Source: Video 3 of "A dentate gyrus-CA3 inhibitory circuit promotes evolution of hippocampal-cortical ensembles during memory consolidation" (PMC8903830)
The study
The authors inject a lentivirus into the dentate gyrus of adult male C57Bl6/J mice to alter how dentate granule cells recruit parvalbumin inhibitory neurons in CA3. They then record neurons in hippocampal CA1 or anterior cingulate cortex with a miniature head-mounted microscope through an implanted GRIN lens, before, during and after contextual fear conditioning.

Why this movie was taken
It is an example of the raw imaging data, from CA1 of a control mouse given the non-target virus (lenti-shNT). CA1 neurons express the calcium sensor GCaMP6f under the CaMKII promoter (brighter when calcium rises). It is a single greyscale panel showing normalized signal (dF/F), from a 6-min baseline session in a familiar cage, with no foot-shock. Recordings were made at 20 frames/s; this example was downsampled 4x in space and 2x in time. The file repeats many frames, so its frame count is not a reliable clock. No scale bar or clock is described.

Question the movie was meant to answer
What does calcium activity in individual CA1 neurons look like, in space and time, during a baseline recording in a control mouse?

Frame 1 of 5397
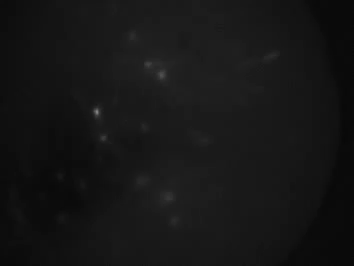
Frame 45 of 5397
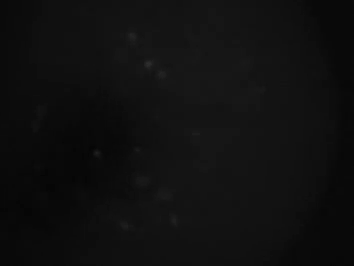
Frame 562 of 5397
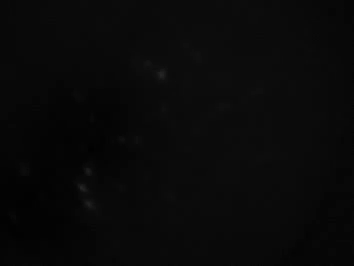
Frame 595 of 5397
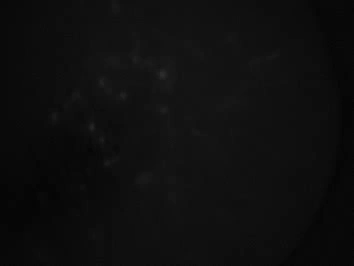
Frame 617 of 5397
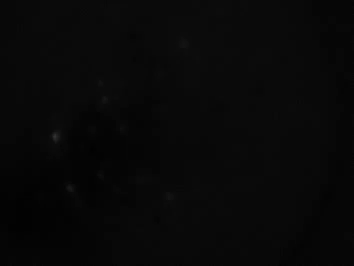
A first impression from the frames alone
A spatially scattered set rises and falls together in recurring episodes, unlike the crowded cells beside it. Seen: the same outer sites are lit together in frames 1, 1519-1534, 2718, 2761, 2850 and 3835 and are mostly dark or below background between. The summary reports positive correlation for every pair, persisting after removal of the shared background, while compact cells are essentially uncorrelated. Inference: this may be a cell class or sublayer that follows arousal, locomotion or a common input. Interneurons from imperfect promoter specificity are possible. Axial movement or shared blurred neuropil could also contribute, because the background rises at the same time.

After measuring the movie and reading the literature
Scattered CA1 cells switch on together in bouts
In one control mouse, 15 of 15 scattered spots beside the crowded CA1 cells, at least some with visible processes, became active together in about seven bouts of 4 to 19 seconds while the crowded cells fired independently; they may be inhibitory neurons, but neither their identity nor what the mouse was doing was recorded in the movie.

What cannot be tested comes first: the movie carries no behaviour, marker or depth, so the class of these cells and the cause of their bouts are inference. It is one mouse, and the pattern is absent from the other three movies, 0 of 3.

What is seen is firm. A crowded patch at lower left holds small cells with brief, rare, independent transients, as pyramidal cells are expected to show. Around it lie sparser sources, some with processes. After subtracting each one's own surround, 15 of 15 follow the mean of the others beyond every circular shift, and 0 of 105 pairs are negative. Mean r is 0.46 after detrending, against 0.007 for 50 compact cells and 0.000 for 40 empty sites. Choosing members in one part of the movie predicts co-activity in another in 3 of 3 splits (r 0.25-0.41; non-members about 0). Activity falls into about seven bouts; five recruit all 15 and two recruit 10-11.

Motion is the serious artefact, because the lens rim of a motion-corrected movie reports movement. Rim and background components explain 45% of the detrended group signal, and removing them cuts r to 0.28. That counts against a purely cellular reading, but 93% of pairs stay positive, and within bouts the cells peak at different times (r 0.20; first component 26%), which one optical factor cannot give. A small axial contribution remains possible.

Identity is open. The cells are sparser, less bursty and longer lasting than compact cells, and in-plane dendrites have been used to recognise oriens/alveus interneurons that are more active in locomotion (PMC6428725). Against this, CaMKII-AAVs usually label few hippocampal interneurons (PMC10088982), and rim jitter did not rise in bouts. I put off-target interneurons at about 0.5 and pyramidal cells of another layer or edge at about 0.35. Compact cells are not silenced in bouts.

In every calcium figure of the paper that I viewed, correlated pairs are counted for whole populations and no such set is shown. In this movie about half of strong distant pairs lie within it. Yet the paper's pair counts did not follow time moving and were higher in the freezing context, so there is no evidence that its conclusions are affected.

Shared activity of CA1 interneurons is known (PMC6850773). What is left is an example of a co-active subset in this kind of recording, of uncertain class.

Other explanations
1. Pyramidal cells of another sublayer or field edge with shared input (about 0.35). For: promoter bias; low published leak; layers differ in PV puncta in this paper. Against: sparse spacing, in-plane processes, low skew. Not excluded.
2. Axial or lateral motion as main cause (about 0.07; minor contributor likely). For: rim/background components explain 45% of detrended group variance; outer background tracks the group (r 0.65); in the most negative rim state the group is on in 45% of frames versus 0% in the most positive. Against: those components carry much of the background itself; r 0.28 remains; within-bout variance is not rank one; compact cells in the same field stay uncorrelated. Width fits show no consistent sharpening: most ROIs are slightly narrower when bright, as brighter signal alone would also give. Small axial motion remains possible.
3. Shared neuropil (about 0.03). Against: annulus subtraction; zero at 40 sham sites. The compact-field background also rises a little with the group (r 0.38).
4. Astrocytes (about 0.05). Against: 1-2 s transients with individual timing; promoter.
5. One cell counted twice: likely for some pairs, e.g. (194,132)/(203,140), r 0.74. Dropping two such ROIs leaves r 0.48.

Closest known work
Nearest, opened: PMC6428725 (passages): CA1 oriens/alveus interneurons chosen by in-plane horizontal dendrites, more somatic calcium in locomotion. Same: in-plane processes, bout-like activity. Differs: targeted two-photon imaging with speed measured; here neither class nor speed is known.
PMC6850773 (opened, passages): pairwise activity correlations among CA1 SOM interneurons; locomotion-positive and -negative groups. Differs: Cre-defined, VR task.
PMC10088982 (opened, passages): CaMKII-AAV leak into hippocampal interneurons, mostly low. Differs: AAV5/9 opsins, no imaging of activity.
PMC10808551 (abstract; passages in a check uninformative): PV and CA1-3 SST interneurons follow running.
PMC12219470 (opened): CA1 miniscope; passages irrelevant.
Left as new: only the example of a co-active scattered set within a CaMKII-GCaMP CA1 miniscope field. Eight searches of open-access titles and abstracts found none; full texts could hold one.

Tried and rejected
Background only: rejected by annulus, sham and partial correlation. Slow display trend: result stands after detrending. Motion as sole cause: rim regression lowers but does not abolish r; first rim fit failed on a code error and was redone. Circular selection: checked by held-out splits. Compact cells silenced in bouts: not seen; active fraction 5.2-5.3% in, 3.7-4.4% out; population r 0.12, though five compact-side ROIs follow the set at 0.22-0.41. Movement from rim jitter: negative (p=0.39). Repeat in other movies: 0 of 3. Distance dependence: none.

